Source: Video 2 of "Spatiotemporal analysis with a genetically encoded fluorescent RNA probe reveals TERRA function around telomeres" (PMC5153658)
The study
The authors built a fluorescent probe for TERRA, a non-coding RNA transcribed from telomeres (the chromosome ends). They use single-particle imaging in living human osteosarcoma U2OS cells to follow TERRA, telomeres and the protein hnRNPA1, and ask how TERRA acts on telomere-binding proteins.

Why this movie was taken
It is the telomere channel of a recording of a cell expressing both the TERRA probe (EGFP, not shown here) and iRFP-TRF1, stably expressed. TRF1 is used to label telomeric DNA and is fused to a near-infrared fluorescent protein; it is shown in magenta. The movie is a single panel showing the nucleus, with no drug or other treatment described. Laser light enters at an inclined angle, and an EM-CCD camera records the iRFP signal at 100 ms per frame; the file has 70 frames, so about 7 s. No clock is printed. Scale bar 4 µm.

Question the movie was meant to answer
Where is the telomere marker in the nucleus of a living cell, and how do its position and appearance behave over a few seconds?

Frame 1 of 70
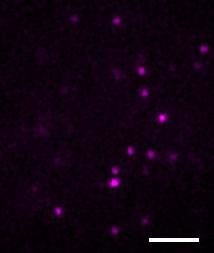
TRF1 is holding the chromosome ends of this living U2OS nucleus in discrete foci. About fifteen distinct iRFP-TRF1 spots, plus several dim, blurred ones, stand out from a weak nucleoplasmic haze that probably includes unbound TRF1 and out-of-focus light. TRF1 is a shelterin protein that binds double-stranded TTAGGG repeats as a homodimer, so one telomere gathers many copies, and each spot should mark one telomere or a few lying together.

U2OS cells lack telomerase and maintain telomeres by recombination (ALT), which is known to leave them with very uneven repeat lengths and with telomere clusters. That could explain why two foci far outshine the rest, although depth in the illuminated layer also changes brightness. One of these bright foci has a dimmer neighbour about 1 µm away, close but resolved. U2OS nuclei carry well over a hundred chromosome ends, so this optical section captures only a fraction, scattered through the nucleus with no single gathering point.

Telomeres also template TERRA, whose probe is not shown here. Over the next 7 s the recording tests how far these chromatin-tethered sites move and whether their TRF1 signal holds, giving the reference against which TERRA's motion can be judged. One frame cannot yet show mobility.

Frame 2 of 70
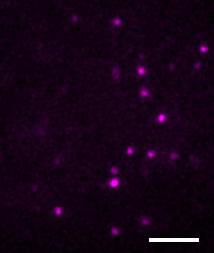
The telomeres stay in place over this 100 ms step, as expected for chromatin tethered within a much longer chromosome. Each clear TRF1 focus can be matched to itself in the previous frame, and apparent shifts are about 0.1 µm or less. They have no common direction, so the nucleus as a whole did not detectably drift. Thermal jiggling of the chromatin could produce steps this small, but so could localisation error, so they do not yet measure mobility. The close pair remains resolved about 1 µm apart.

Nearly all the foci, and the nucleoplasmic haze with them, look brighter than in the first frame; the focus nearest the cropped edge gains most, by about a third. Because bound and diffuse signal rise together, this is probably a change in illumination or recording at the start rather than TRF1 loading. In photobleaching experiments on other U2OS cells, TRF1 does exchange between telomeres and nucleoplasm, but its recovery was followed over many seconds (PMC8988007). The edge focus's extra gain could be noise or a slight change in depth.

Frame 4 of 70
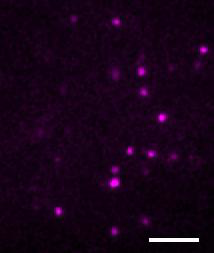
The telomeres remain confined over these 200 ms, each bright TRF1 focus staying within about 0.1 µm of where it was. The focus at the cropped edge and the lower of the two foci near the upper middle shift by about that much, in opposite directions, while the brightest focus hardly moves. That argues against drift of the whole nucleus and fits independent local jiggling of chromatin. In other telomere-tracking work, steps over such times are typically tens of nanometres, so part of this shift could be localisation error. The close pair stays about 1 µm apart, showing neither fusion nor separation.

Most sharp foci brighten a little further, which again looks like a shared change in illumination or recording rather than TRF1 recruitment. The edge focus rises with them and remains ahead. Its dim neighbour does not follow: it fades slightly and spreads while the sharp foci gain. Slight movement out of focus probably explains this better than TRF1 release, though at such low signal noise could contribute.

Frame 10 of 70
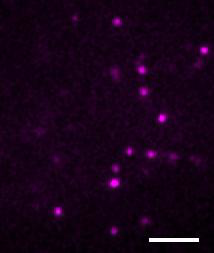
Most telomeres remain tethered over these 600 ms, but two TRF1 foci make small moves of their own. The upper of the two foci near the upper middle holds still for about half the interval, then creeps roughly 0.15 µm away from its partner. Because the shift builds over successive 100 ms exposures, it is more convincing as real motion than the earlier steps. The dimmer member of the close pair also moves about 0.1 µm from its bright neighbour, widening their gap to nearly 1.2 µm. The brightest focus barely moves, so whole-nucleus drift cannot explain this. Each telomere probably jiggles within its local chromatin, and nothing here indicates directed transport.

The sharp foci keep their TRF1 signal, with no clear loading, loss or bleaching. The edge focus's dim neighbour sharpened and faded again, so its earlier fading was reversible flicker, more consistent with noise or small depth changes than TRF1 release.

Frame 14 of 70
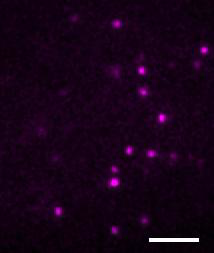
The telomeres keep making small, independent excursions, and one of them now doubles back as a tethered site should. Over the last 200 ms the dimmer TRF1 focus of the close pair moves toward its bright neighbour, closing the gap from nearly 1.2 µm to about 1.05 µm. The widening noted earlier was therefore not the start of lasting separation. Chromatin elasticity and thermal motion would be enough to produce this, without active pairing, though one reversal does not measure confinement.

The focus at the top of the field shifts about 0.15 µm toward the nuclear interior in small, uneven steps, while the brightest focus scarcely moves, again arguing against whole-nucleus drift. Four hundred milliseconds is too short to tell a directed move from a random run.

The focus just above the close pair looks somewhat brighter and the dim neighbour of the edge focus more compact. Other faint foci blur or fade, so unequal depth changes and noise remain likelier than TRF1 exchange.

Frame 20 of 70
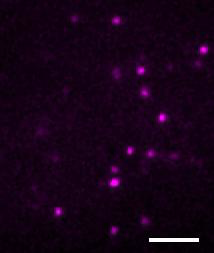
The telomere at the top of the field reverses its earlier inward excursion, as a tethered chromosome end can. Its TRF1 focus moves about 0.25 µm back outward over these 600 ms: little at first, then a step of roughly 0.15 µm within one 100 ms exposure, then almost no movement. The earlier inward shift was therefore not sustained transport. The brightest focus and the edge focus barely move, which rules out whole-nucleus drift. Thermal forces on locally flexible chromatin probably suffice, although a brief ATP-dependent chromatin rearrangement cannot be excluded from one step.

The close pair keeps its gap near 1.05 µm, so the two telomeres neither merge nor resume separating.

The TRF1 focus just right of the one above the close pair dims over the last few exposures, while its immediate left neighbour and the brightest focus stay strong. Uniform bleaching would not be so selective. A small move in depth is likelier than sudden TRF1 release, and recovery would support that.

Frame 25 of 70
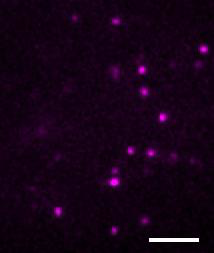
The dimmed telomere regains its signal, which favours a reversible change in visibility over TRF1 release. The TRF1 focus just right of the one above the close pair brightens again within about 200 ms and remains bright through these 500 ms. Release and rebinding of many TRF1 molecules that quickly is hard to reconcile with the slower turnover measured in other cells. The telomere probably moved slightly in depth and returned, though camera noise may have contributed.

The dimmer member of the close pair moves about 0.1 µm toward its bright neighbour, mostly in the last 100 ms, and the gap narrows to roughly 0.9 µm. Its signal also weakens, making its position less certain, so this is an approach within local jiggling rather than evidence of pairing.

The telomere at the top of the field does not continue outward; it edges back by less than 0.1 µm. The other sharp foci stay within about 0.1 µm of their positions, consistent with tethered chromatin.

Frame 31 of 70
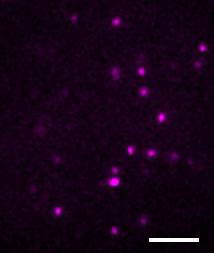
The upper of the two telomeres near the upper middle reverses its earlier move away from its partner, the rebound expected if local chromatin restrains it. Its TRF1 focus moves just over 0.1 µm back over these 600 ms, in small increments rather than one jump, while the partner wavers with little net shift; their gap narrows from about 1.75 to 1.65 µm. The edge telomere moves a similar distance in nearly the opposite direction, mostly midway through the interval, and the brightest focus stays put. The moves therefore look local, and thermal motion with elastic recoil is probably enough.

The dimmer member of the close pair stops approaching, holding a gap of about 0.95 µm, so its recent approach did not lead to merging.

The edge telomere loses about a quarter of its TRF1 signal, most of it over the same few exposures in which it shifts. Dimming that coincides with movement, while other sharp foci largely hold, suggests that the telomere is also leaving the sharpest depth. Its faint neighbour becomes more compact in the last 200 ms, but only slightly brighter, as it has flickered before; nothing shows TRF1 passing between them.

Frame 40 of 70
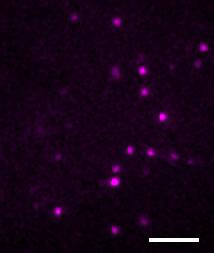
The dimmer telomere of the close pair moves away again, as expected if it fluctuates about a tethered position rather than pairing. Its TRF1 focus retreats about 0.1 µm from its bright neighbour by midway through these 900 ms, and the gap then holds near 1.05 µm, roughly where it began.

Several telomeres in one half of the nucleus (the edge focus, both upper-middle foci and the bright one below them) end up displaced by about 0.1 µm in the same direction, while the brightest focus and its lower neighbours scarcely move. Neighbouring chromatin can move coherently over micrometres in other human nuclei, so a shared regional shift or slight nuclear deformation is possible. Each displacement is close to localisation error, and the lower upper-middle focus first moved the opposite way before a late step, so this is only a hint.

Most sharp foci hold their TRF1 signal with no obvious bleaching, but the edge telomere does not regain what it lost: it dips further, then ends about where this interval began, still well below its level of the first 2.5 s. Its neighbour merely flickers. The blurred focus beside the upper of the two upper-middle telomeres has meanwhile become tighter and about a third brighter than in the first second or so. Opposite changes in different telomeres fit separate movements in depth better than bleaching or general TRF1 loss.

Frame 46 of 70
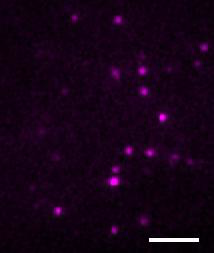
The telomere at the top of the field makes another excursion, while most chromosome ends stay near their tethered positions. Its TRF1 focus creeps roughly 0.2 µm outward over these 600 ms in small increments, mainly after the first 100 ms. Because it has already reversed twice, this fits continued wandering of locally flexible chromatin better than directed transport. The two foci above the close pair shift together by about 0.1 µm, keeping their spacing; shared chromatin motion is possible, but the shift is near localisation error. The edge and upper-middle foci barely move, so the earlier hint of a regional shift does not develop further. The close pair still sits about 1 µm apart.

The lower upper-middle telomere blurs midway, then sharpens within about 100–200 ms, probably a brief move in depth rather than TRF1 exchange. The edge telomere stays below its early level and ends dimmer still, at roughly half its signal of the first 2.5 s, with little sideways movement. Unsaturated foci such as the two above the close pair hold their signal, so general bleaching is not the explanation; a change in depth remains likelier, with noise adding to the last dip.

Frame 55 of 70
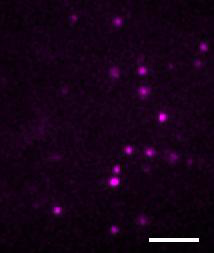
The brighter telomere at the top of the field turns back again, the repeated reversal expected of a chromosome end wandering within tethered chromatin. Its TRF1 focus moves about 0.15 µm inward, mostly within two or three exposures early in these 900 ms. It then wavers by about 0.1 µm and ends inward again, undoing most of its last outward excursion. The dimmer member of the close pair slips sideways by just under 0.1 µm, near localisation error, and the gap stays about 1 µm. The brightest focus barely moves, so whole-nucleus drift is again unlikely.

The edge telomere brightens within about 300 ms, then fades again, ending only slightly brighter than at the start and well below its level of the first 2.5 s. The rebound is too reversible for bleaching alone and fits a telomere wavering in depth, with noise, around a position that is now less well focused. The lower upper-middle focus broadens and weakens again without a clear sideways shift, probably because the telomere sits slightly out of focus. The other sharp foci persist, giving no sign of sustained TRF1 loss across the nucleus.

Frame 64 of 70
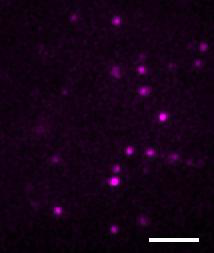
The telomeres remain tethered, with no lasting change in arrangement over these 900 ms. Most sharp TRF1 foci end within about 0.1 µm of where they were, and the close pair keeps its gap near 1 µm, so neither merging nor separation develops. The brighter telomere at the top of the field wavers throughout and ends about 0.1 µm away, more sideways than outward, with much of the sideways shift in the last exposure. That late step is too small to tell from localisation error or ordinary chromatin jiggling.

The lower upper-middle telomere becomes more compact, then its TRF1 signal stretches sideways in the last 200 ms with little net displacement. The earlier broadening was therefore reversible, favouring a depth change over TRF1 loss. The new stretch could be motion within one 100 ms exposure, partly overlapping telomeres, or noise; two ends cannot be resolved here. The edge telomere flickers around roughly 60% of its signal of the first 2.5 s, so its dimming has lasted. Several faint foci also flicker, while most strong ones persist, showing no general TRF1 dissociation or obvious bleaching.

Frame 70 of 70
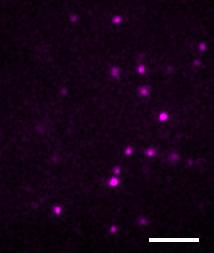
Most telomeres end the recording close to where they began, as tethered sites that jiggle locally without changing neighbourhood; most have by now accumulated a common shift of about 0.1 µm, probably slow movement of the whole nucleus or its support. The lower upper-middle telomere loses its sideways stretch within about 100 ms, then varies in compactness and ends broader and dimmer. The stretch was therefore not two ends separating; motion during exposure, depth change or noise remain possible.

The dimmer member of the close pair moves about 0.1 µm toward its bright neighbour, mainly in the last exposure, narrowing the gap to roughly 0.95 µm. Similar approaches have reversed before, so this is no evidence of pairing. In other human cells, tethering and subdiffusive motion keep telomeres from meeting, and mergers are very rare (PMC8988007). The brightest telomere stays almost still.

Most strong TRF1 foci persist over the 7 s while faint ones flicker, indicating stable telomere marking without widespread loss. The edge telomere is the exception, ending at about 60% of its level of the first 2.5 s after moving outward and blurring slightly, more likely a change in depth than TRF1 release. Individual TRF1 molecules could still exchange unseen. The repeated reversals fit constrained chromatin motion, though 7 s is too short to establish confinement for every telomere, and TERRA's role cannot be judged from this channel alone.

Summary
TRF1 binds telomeric repeats, so many copies gather at each chromosome end while unbound protein probably adds to the weak haze. In this U2OS nucleus, about fifteen TRF1 foci of very unequal brightness stayed recognisable for 7 s. By 0.9 s the dimmer member of a close pair had moved away from its partner (nearly 1.2 µm), by 2.4 s it had approached (0.9 µm), and it ended near 0.95 µm without merging. The telomere at the top of the field moved inward by 1.3 s, outward about 0.25 µm by 1.9 s, and reversed again later. Such wandering fits chromosome ends held by surrounding chromatin; in other human cells, tethering and subdiffusion make telomere mergers very rare (PMC8988007). One focus near the pair dimmed by 1.9 s and recovered within about 200 ms, more likely a depth change than TRF1 exchange. The edge telomere instead dimmed lastingly, from about 2.6 s, to about 60% of its earlier signal. A common shift of about 0.1 µm built up gradually over the 7 s, so earlier remarks excluding nuclear drift hold only for individual short steps.

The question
The marker sits in discrete foci scattered through the imaged part of the nucleus, without one gathering point (frame 1). Their arrangement persists to frame 70. Individual foci make excursions of roughly 0.1–0.25 µm, often reversing (frames 10, 14, 20, 25 and 46). With the common shift removed, wandering is uneven: about 0.03 µm (r.m.s.) for the brightest focus and the lowest focus, but 0.08–0.09 µm for the top and edge telomeres and the dimmer pair member. Most strong foci keep their TRF1 signal after a shared brightening over the first few frames, while faint ones flicker, blur or sharpen. The movie answers the question clearly for location and overall stability, but only partly for mobility: small single steps approach localisation error, depth is not measured, and the recording is too short to show confinement of the slowest drifters. A companion reconstruction of the same field carries a scale bar about 14% longer, so absolute distances could be somewhat smaller. The movie cannot measure TRF1 exchange or TERRA's effect, and display saturation may hide modest bleaching in the brightest foci.

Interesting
The edge telomere moves about 0.25 µm outward, more than the common shift, and its signal falls as it moves (frames 25, 31, 46, 70) while its width grows by about a tenth. Over the same seconds the blurred focus beside the upper of the two upper-middle telomeres tightens and brightens by about a third. Opposite changes argue against bleaching and fit telomeres moving differently in depth, through chromatin motion or slight nuclear tilt or deformation. Confidence is high for the trends and moderate for the cause. Fast volumetric imaging with a nuclear-envelope marker, with and without ATP depletion, would test it.

Telomeres of similar brightness differ almost threefold in wandering (the top focus against the lowest one), so localisation error alone does not explain the spread. In UMUC3 cancer cells, telomere motility was also widely heterogeneous, with shorter telomeres moving more and the fastest motion needing energy (PMC2585561). Whether length matters here is unknown, because depth also changes brightness. Combine tracking with telomere FISH on the same nucleus.

The brightest focus, the bright member of the close pair, outshines the rest throughout; a second bright focus is rivalled by the edge telomere during the first 2.5 s. They may carry longer repeats or be clusters typical of ALT (recombination-based telomere maintenance), and PML staining with z-stacks could tell. The blurred focus is elongated from the start and becomes rounder. It could be two unresolved telomeres, one extended cluster, or one telomere entering focus; confidence is low, and super-resolution imaging could distinguish these.

